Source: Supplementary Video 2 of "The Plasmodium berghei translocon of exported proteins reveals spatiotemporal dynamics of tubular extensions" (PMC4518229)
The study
The authors fluorescently tag proteins of the parasite's export machinery and image live mouse malaria parasites inside red blood cells, examining tubules in the host cell and the parasitophorous vacuole, the compartment enclosing the parasite.

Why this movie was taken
It is a photobleaching (FRAP) test on a live trophozoite-infected erythrocyte of the mCherryPV line. The reporter is an amino-terminal fragment of IBIS1 fused to mCherry, not exported into the host cell and used as a marker of the vacuole. The single panel is greyscale, presumably mCherry. Confocal imaging at 37 °C; a selected area is bleached for 200 ms with a 405 nm laser, then scanning resumes. The first frame is a title card. A clock is printed at top right (about 00:03:02.6 in the last frame, probably h:min:s); frame interval not stated. Scale bar 2 µm.

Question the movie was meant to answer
What happens to the fluorescence in a tubule, and in the rest of the labelled compartment, after the tubule is bleached?

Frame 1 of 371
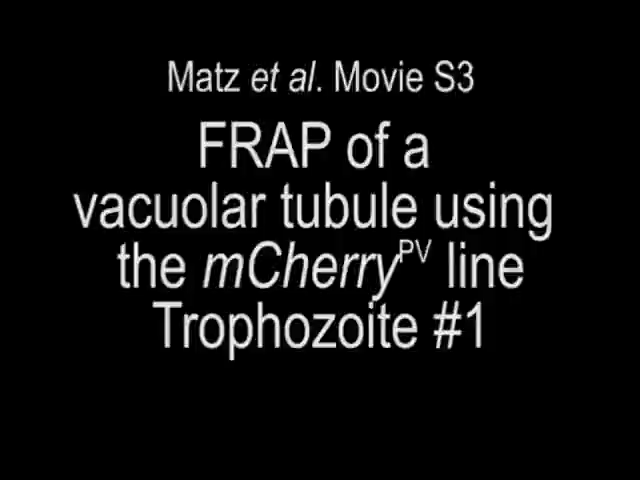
A Plasmodium berghei trophozoite lives inside a mouse red blood cell but never touches its cytoplasm directly: the parasite's plasma membrane is wrapped by a second membrane, and the thin space between them is the parasitophorous vacuole. Proteins the parasite secretes arrive in this space first, and those bound for the host cell must then be moved across the vacuolar membrane. That membrane can also extend into the erythrocyte as tubules. The mCherryPV reporter, a fragment of IBIS1 fused to mCherry, is secreted but not exported, so it should mark the vacuole and any tubule whose interior is open to it.

Bleaching a tubule destroys its mCherry irreversibly, so within minutes signal can return mainly by unbleached protein moving in. If tubule and vacuole share one lumen, the tubule should refill within seconds or so, at some cost to the vacuole's own signal; a sealed or detached tubule should stay dark. Dimming of the whole vacuole could also come from bleaching by the scan itself, which will need watching.

No cell is visible yet. This title card announces FRAP of a vacuolar tubule in "Trophozoite #1", so the parasite's starting state and the tubule's connection remain unknown.

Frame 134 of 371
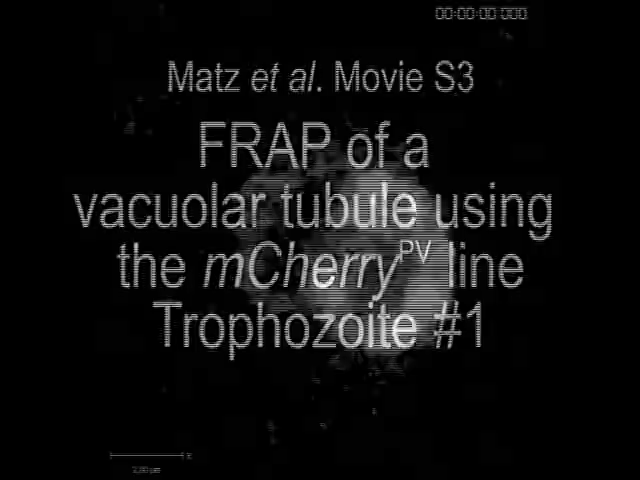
The trophozoite has filled its vacuole with mCherryPV before the experiment begins: at clock zero, the reporter forms a thick, uneven ring roughly 4-5 µm across, strongest along one flank, around a dimmer interior. This fits secreted protein collecting between the parasite's plasma membrane and the vacuolar membrane, with the parasite's own cytoplasm largely unlabelled. The unevenness probably means the space is wider in some places than others, although reporter still in the parasite's secretory pathway could add to it.

On the side away from the bright flank, a much fainter, curved band reaches about 1-2 µm beyond the main body, apparently into the host cell. It is probably the tubule, dim because a narrow lumen holds few reporter molecules, but the fading title overlies it, so neither its junction with the vacuole nor true brightness can be judged. No bleaching or recovery is evident yet; this frame gives only a provisional layout of the labelled compartment.

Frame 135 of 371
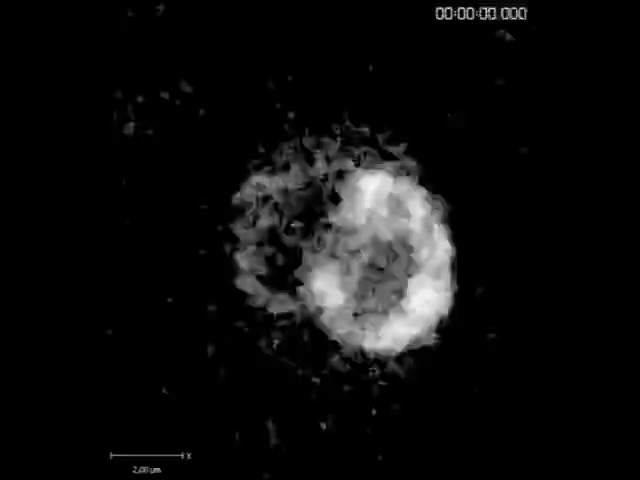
The parasite has not changed, since the clock still reads zero, but with the title gone its pre-bleach state can be read. The vacuole, about 4 by 5 µm, holds concentrated mCherryPV along the outer flank and at two bright patches on the side facing the tubule, so the reporter is less one-sided than I described. The moderate signal over the parasite's interior probably comes from vacuole above and below the focal plane, or from reporter still being secreted.

The tubule is better described as a faint loop than a short band: it bows about 2 µm into the host cell and seems to meet the vacuole near both bright patches, although noise leaves either junction unproven. The space it encloses is nearly dark, as expected if the reporter stays out of the erythrocyte cytosol. The loop probably curves just beneath the red cell membrane, which is not visible here. If both ends are open, mCherryPV could refill it from two directions after bleaching.

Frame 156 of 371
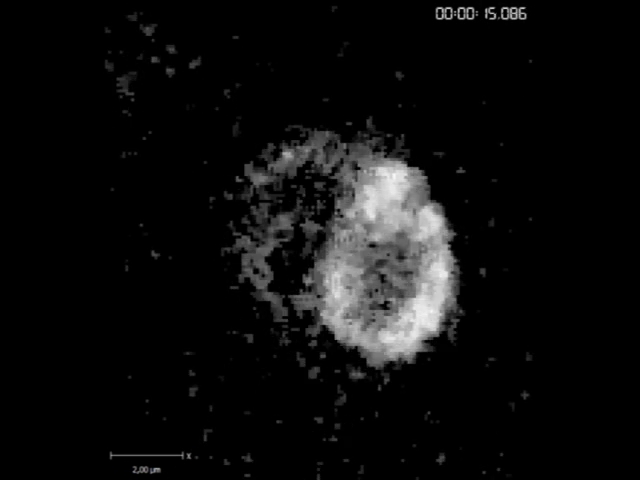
The parasite is still in its pre-bleach state as far as these frames show. Over 15 s the loop never blacks out, and its changing gaps are no larger than the noise between scans. The clock advances in steps of about 1.5 s, so a tubule refilling faster than that could hide a brief bleach. The vacuole stays about as bright throughout, so bleaching by the scan itself seems slight so far.

What does change is how mCherryPV is distributed around the parasite. From about 7 s the upper patch stands out as a lobe, and by 15 s a shallow notch separates it from the outer flank. The lower patch has meanwhile blended into a more even rim. The living trophozoite is probably shifting or deforming, widening and narrowing the vacuolar space or turning parts of it through the focal plane; reporter flow could contribute. The loop's upper limb approaches the vacuole most consistently, while its lower junction, which I suggested earlier, remains intermittent and unproven.

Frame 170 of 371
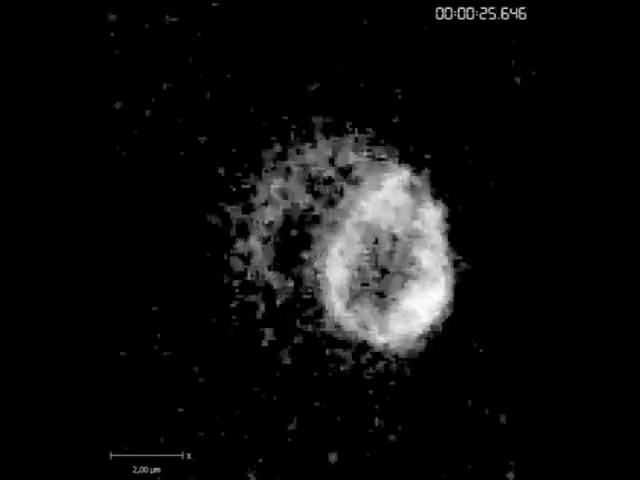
The trophozoite keeps reshaping or turning within its vacuole, and the tubule still shows no bleach. The notch I described at 15 s is already filled in by 16.6 s, so it was probably a passing dip in signal rather than a lasting constriction of the vacuole. The upper lobe stays broad until about 21 s, then appears as a narrower, slanted band at 24 s, and by 25.6 s mCherryPV outlines the parasite as a more continuous ring, brightest at the lower outer flank. A change this quick probably reflects the parasite tilting or deforming so the focal plane cuts its vacuole differently; reporter flowing along the space could contribute, but new secretion would hardly redistribute it in seconds.

The tubule's upper limb continues to run up to the vacuole, supporting though not proving an open junction, while its lower limb breaks up and reappears between scans. The vacuole has not clearly dimmed, so scan bleaching still looks slight.

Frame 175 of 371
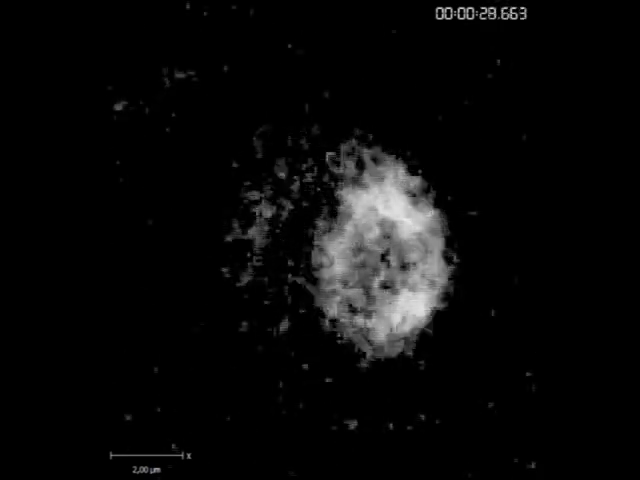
The whole labelled compartment loses mCherryPV signal in one step between 27.2 and 28.7 s, tubule and vacuole together, so this is probably not the bleach. The tubule falls from a nearly complete loop to scattered patches with about a third of its previous signal, and its upper limb, until now its steadiest link to the vacuole, has largely gone. The drop far exceeds the flicker of earlier scans.

The vacuole dims in the same step, and not in the pattern a pulse on the tubule should leave: its outer flank, the part farthest from the tubule, loses about 30%, as much as the tubule-facing rim. The clock also keeps its usual 1.5 s step, so scanning did not pause for a bleach. With contrast between rim and interior flattened too, the parasite has probably slipped briefly out of the focal plane, or the frame is poorly encoded. Gradual scan bleaching would not produce so sudden a step. Very fast mixing of bleached reporter through a shared lumen is not excluded by one scan; lasting loss would favour it, whereas a joint return would favour focus.

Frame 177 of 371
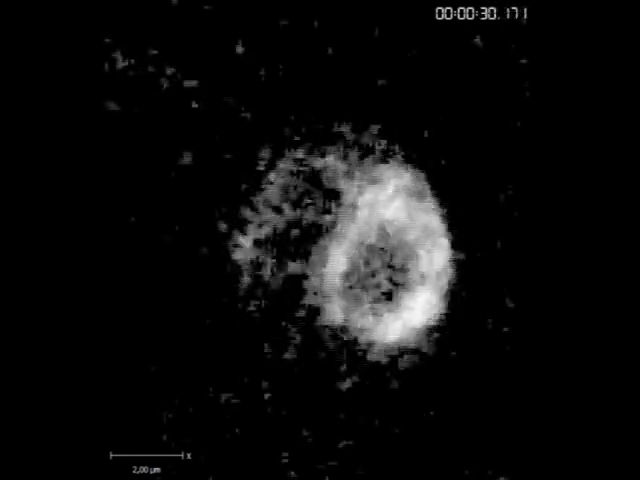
The labelled compartment regains mCherryPV signal almost everywhere within one 1.5 s scan, which points to the parasite settling back into focus rather than to exchange of reporter. The tubule's upper limb again arches from the vacuole round to its far side, while the lower limb remains broken.

The vacuole recovers in the same step. Its tubule-facing rim brightens, its outer flank regains about 40%, to nearly its level before the dip, and the parasite's interior is again distinctly darker than the ring. A faint tubule cannot supply that much reporter, and new synthesis and secretion could not act in a second, although unbleached protein from vacuole outside the focal plane might contribute. A brief focus shift or a poorly encoded frame explains the joint dip and return more simply than bleaching and refilling. Continuity between tubule and vacuole remains plausible, since the upper limb again meets the vacuole, but this interval does not test it.

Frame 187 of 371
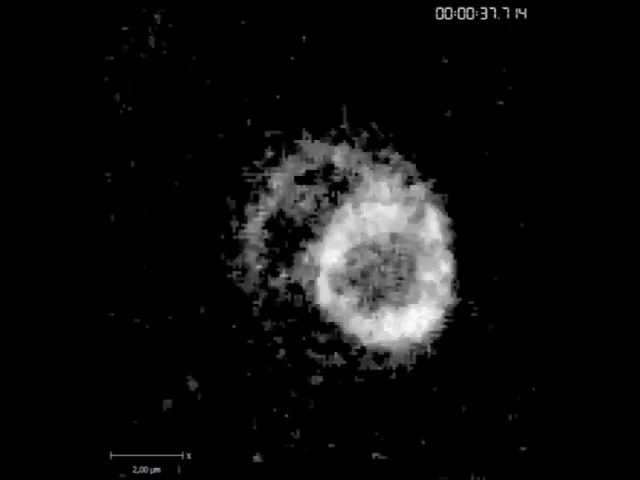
The tubule keeps its mCherryPV through these scans and is at its brightest so far at 31.7 s, with about one and a half times its usual signal, before easing back to its usual level by 37.7 s. The vacuole's tubule-facing rim brightens with it and stays bright. This joint gain, straight after the joint dip, is probably the parasite tilting so that more of the loop and the near side of the vacuole lie in the focal plane. No step loss or gradual refilling is seen, so no bleach is evident.

With more of it in focus, the tubule proves more complex than a single loop: from about 31.7 s a faint band repeatedly divides its enclosed space into two dark areas of host cytosol. This could be a branch or a second limb crossing at another depth. The lower limb approaches the vacuole's inner flank in several scans, making a second junction more plausible but still unproven.

The vacuole tapers toward the upper tubule junction until about 36 s; at 37.7 s that end fades and the bright ring looks rounder, which fits continued tilting or deformation.

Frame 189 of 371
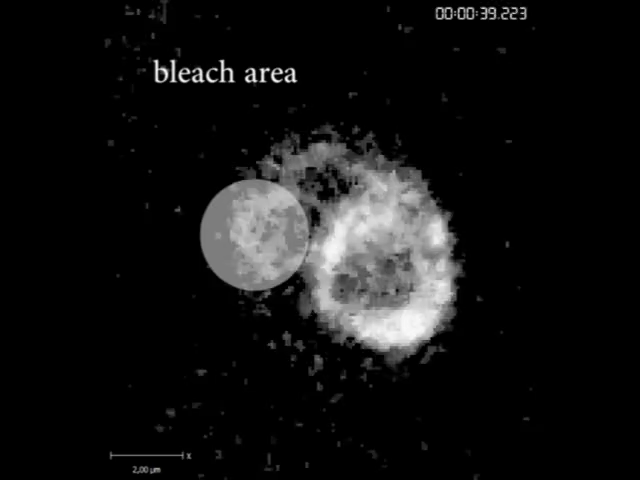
The tubule is now the marked target, and it still holds mCherryPV: patchy reporter shows through the translucent disc, which is about 2.7 µm across and covers the loop's far side and much of its lower limb. Neither tubule nor vacuole has lost signal, so no pulse has visibly been delivered; the disc shows where it will fall, not that it has fallen. The label appears about 10 s after the dip at 28.7 s, further evidence that the dip was not the bleach. The overlay adds its own brightness, so reporter levels inside it cannot be compared with earlier scans.

The vacuole and most of the tubule's upper limb lie outside the target, and both remain labelled. They are the likely source of unbleached reporter if the lumen is continuous. The disc's edge nearly touches the vacuole's inner flank, so stray light could dim that rim directly; loss on the opposite, outer flank would be better evidence of exchange. The parasite's interior has a new outline, but this resembles its earlier tilting or reshaping.

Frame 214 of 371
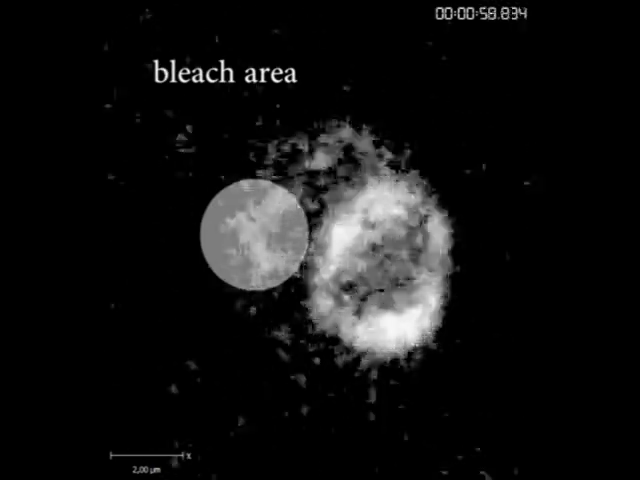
The tubule still holds mCherryPV inside the marked area throughout these scans, so no lasting bleach is evident. Patchy reporter shows through the disc every time, and its shifting pattern is no larger than earlier flicker. A brief loss refilled between scans cannot be excluded, especially under the overlay, but the clock shows no long pause in which a pulse would be expected.

The upper limb, outside the target, arches clearly toward the vacuole at 45 s, then falls to about half its signal near 56 s and only partly returns by 59 s. The vacuole's reporter is also redistributed, from a fairly even ring at 45 s to a bright lower pole and tubule-facing patch, with the outer flank about a fifth weaker. The parasite is probably still tilting or deforming, carrying tubule and vacuole through the focal plane. Because the vacuole as a whole stays within about 7% of its level at 45 s, scan bleaching remains slight, leaving ample unbleached reporter to test for exchange.

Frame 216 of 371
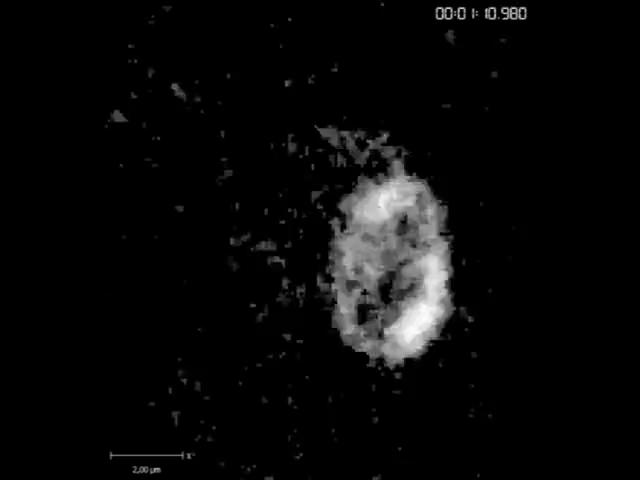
The tubule has now lost most of its mCherryPV, almost certainly to the 405 nm pulse. The clock jumps about 12 s instead of its usual 1.5 s steps, consistent with scanning having paused for the bleach. Where the target lay, only scattered specks remain of the loop's far side and lower limb, with little more than a tenth of the signal the area usually held before the target was drawn.

The rest of the labelled compartment has lost reporter too. The upper limb, outside the target, is reduced to a faint remnant near the vacuole, and the vacuole's signal falls by about a fifth. That loss is strongly graded: the tubule-facing rim drops to about a third and draws in, the upper end dims slightly, and the outer flank is undiminished. Bleached and unbleached protein may have exchanged through an open lumen during the gap, but stray laser light would also hit the nearest structures hardest, and the parasite may have tilted again.

The vacuole still holds ample unbleached reporter. Because the pulse could fall anywhere in the gap, the tubule's darkness does not yet mean it is sealed. Unlike the dip at 28.7 s, this loss spares the far flank.

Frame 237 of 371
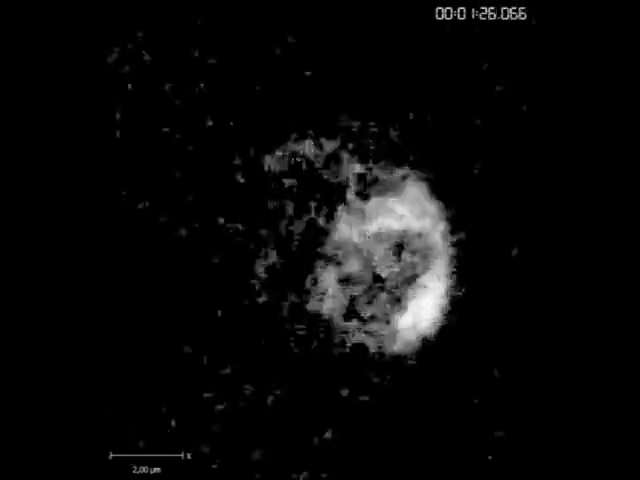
The parasite redistributes mCherryPV within its vacuole and along the tubule's upper limb, while the bleached part of the tubule stays almost empty. The vacuole's tubule-facing rim rises from about 37% to 55% of its level just before the loss, mostly between 74 and 79 s, and the upper limb brightens alongside it, more than doubling to a clear band at the vacuole by about 81 s. Over the same scans the vacuole's upper end and, more slightly, its outer flank fade, so its total signal hardly changes. This gradual, balanced shift fits unbleached reporter moving from the far side of the vacuole toward the bleached side and into the upper limb. Tilting could move signal in the same way, and the upper bright patch does shift outward.

Inside the target, averaged scans suggest only a faint arc along the far side from about 75 s, at roughly a fifth of its usual level before the bleach and not growing. Because this loss did not reverse in one scan, it is a real bleach. A tubule that stays dark beside a refilling upper limb suggests a narrow or blocked passage, a poorly mobile reporter, or a limb outside the focal plane; a sealed tubule is not excluded.

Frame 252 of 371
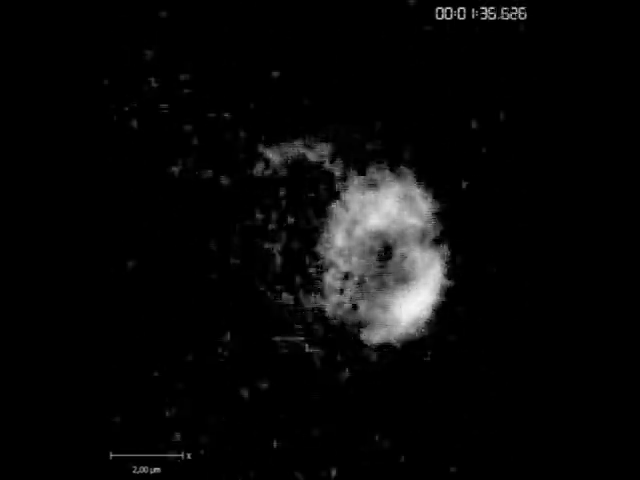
The bleached tubule is not refilling with mCherryPV at a detectable rate, even though at least 25 s have passed since the pulse. The upper limb is a distinct arch reaching almost to the vacuole, holding about the level it had regained, but the far side and lower limb show only shifting specks. Their summed signal stays at about a sixth of its usual level before the bleach, and the faint far-side arc has not built up.

A soluble protein in an open lumen a few micrometres long should even out within seconds. The contrast between the labelled upper limb and the dark far side therefore suggests a constriction, a break or poorly mobile reporter between them. The far side could also have left the focal plane, or hold too little reporter to detect.

The vacuole's upper band broadens into a diffuse cap, and from about 90 s a notch separates it from the bright lower outer flank. Its lower end draws up by about half a micrometre and the flank itself dims by about a fifth by 97 s, so the trophozoite is probably tilting or deforming again. Bright vacuolar regions persist, so unbleached reporter remains plentiful.

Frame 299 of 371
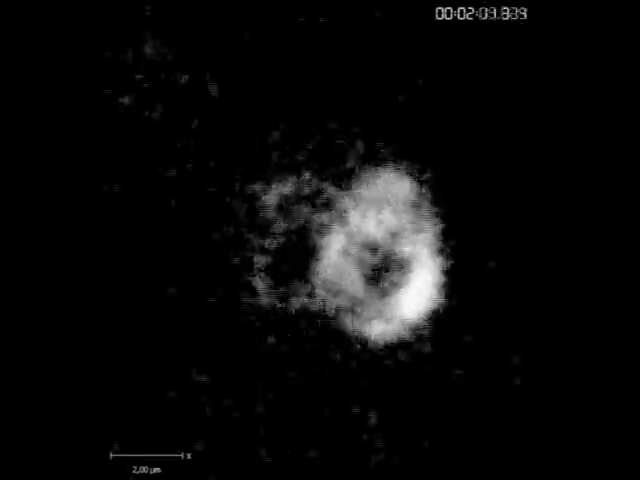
The tubule regains mCherryPV signal abruptly rather than gradually. Its upper limb fades into specks by about 113 s, and the bleached region stays nearly flat until about 115 s, at around a sixth of its usual level before the bleach. Between 115 and 119 s the far side then reappears as a patchy arc with two to three times that signal, about half the usual level, and holds there to 130 s. A faint loop is visible again by then, including the lower limb meeting the vacuole and the band dividing its interior.

The vacuole brightens in the same scans: its tubule-facing rim by about 30%, its upper end by about a fifth. Reporter flowing from vacuole to tubule would not brighten both at once, so the parasite and tubule have probably moved back into the focal plane. The time of return, roughly 45-57 s after the pulse, is then not a refilling rate; the loop may have refilled earlier, out of view.

Reporter inside a region that was bleached still suggests that unbleached protein entered, perhaps through either junction, unless an unbleached limb swung into view. Sudden opening of a narrow neck is possible but would not explain the brighter rim.

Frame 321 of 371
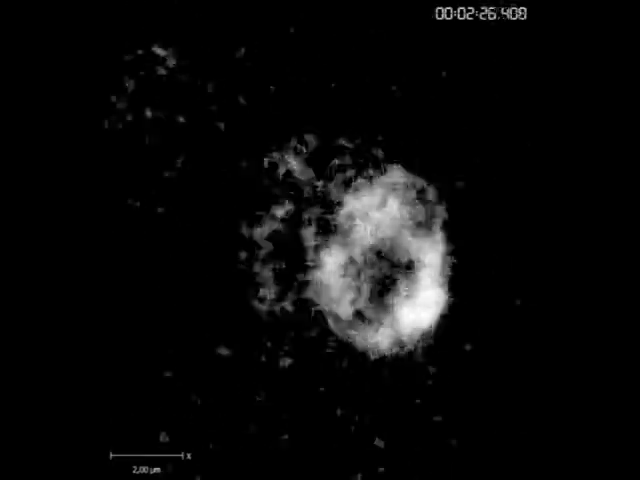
The tubule holds on to the mCherryPV it had regained: patchy reporter lines the bleached far side in every scan for about 16 s, at about half its usual level before the bleach. The signal neither climbs nor falls beyond its flicker. A plateau following an abrupt return is not the curve of slow refilling; it fits a loop that has come back into focus already holding reporter, or exchange that is now near balance. Either way the bleached region is no longer empty.

The dividing band and lower limb close a small loop against the vacuole at about 142 s, but by 146 s the lower limb stops short of it and the upper limb breaks into a separate patch. The junctions are therefore still not reliably resolved.

The trophozoite's dim interior widens below a broad upper lobe, while bright reporter extends further up the outer flank. The parasite is probably tilting or deforming again, and its vacuole still holds ample unbleached reporter.

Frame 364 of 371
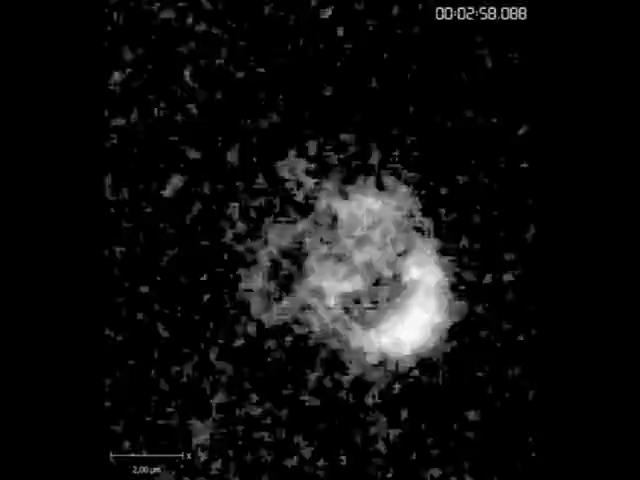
The tubule keeps its regained mCherryPV to about two minutes after the pulse, so the bleached region is not permanently cut off from reporter, unless it has merely settled back into focus. A compact loop against the vacuole is readable at about 151, 157, 170 and 172 s, though hazy at 164 s. It looks fuller at 178 s, but speckle rises across the whole field in that scan, so this is not evidence of further refilling.

The tubule also looks more clearly branched. At about 164-170 s the upper limb is a slanted spur running from the vacuole's upper end into the host cell, apart from the loop, so the dividing band I described earlier is probably the loop's own upper side.

The vacuole's reporter stays concentrated in a crescent along the lower outer flank, while the tubule-facing rim, distinct at 164 s, blends into a hazier interior by 178 s. Tilting or reshaping of the parasite probably explains this better than depletion, since the crescent remains bright.

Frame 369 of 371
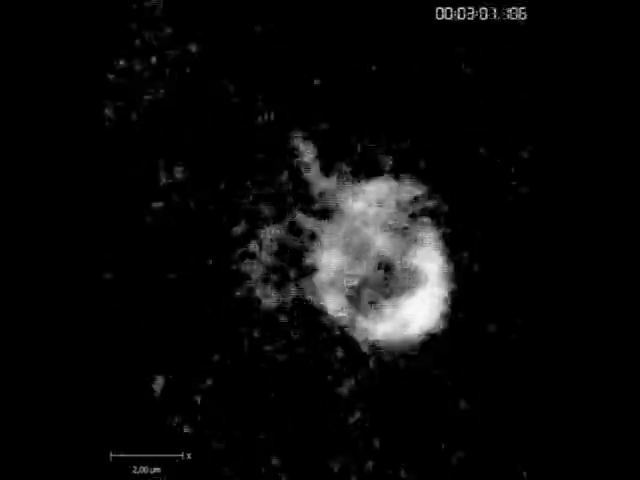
The tubule network keeps its reporter to about 181 s, and its branched layout is now clearer. The spur from the vacuole's upper end sharpens into a band nearly 2 µm long that runs into the vacuolar signal without a visible gap, supporting an open lumen there. The bleached loop still encloses dark host cytosol at 179.6 s, but by 181 s its far side is patchy and its lower limb falls short of the vacuole. Speckle drops across the whole field in that scan, so faint reporter may be suppressed along with the noise; this is not evidence of fresh loss.

The loop holds about half of its usual signal before the bleach, and the spur's region, largely outside the target, is only a little nearer its own earlier level. The shortfall is therefore not confined to the bleached part; a smaller shared pool of fluorescent reporter, or a tubule partly out of focus, would explain both.

The vacuole's tubule-facing rim is distinct again and its outer crescent stays bright, so the hazy interior at 178 s was transient. Its total signal nevertheless remains roughly a sixth below that before the pulse, mostly through a weaker tubule-facing side and upper end.

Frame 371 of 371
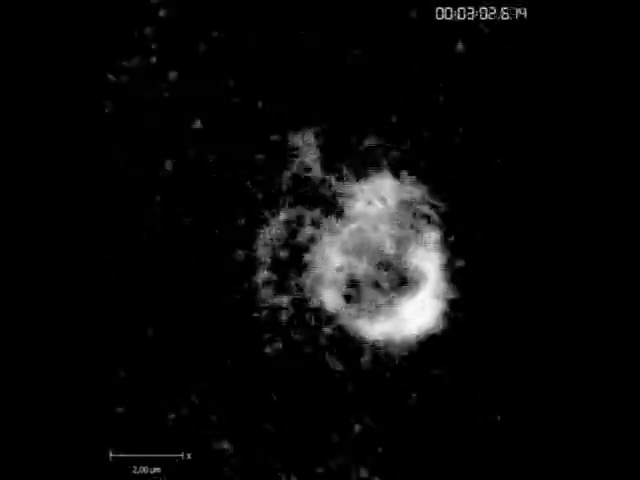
The tubule network ends the recording still holding mCherryPV, about two minutes after the pulse. The bleached loop is readable again at 182.6 s: its upper side arches from the vacuole into a patchy far side around dark host cytosol, while the lower limb stays broken. The patchiness at 181 s was therefore flicker rather than loss. The spur now has a dim gap at its base, so an unbroken join there is brief and counts for little; a small tilt of the parasite or noise could explain both changes.

Overall, the loop lost most of its reporter and about half its usual signal came back abruptly some 45-57 s after the pulse, together with the vacuole's near side. That favours entry of unbleached reporter over a sealed tubule, but the sudden joint return looks like refocusing, so the speed of entry is unknown. The vacuole's outer crescent is undiminished, while the vacuole as a whole ends about a sixth dimmer, through exchange, stray light or tilt. Only one bleach is seen, fitting the single-bleach recording.

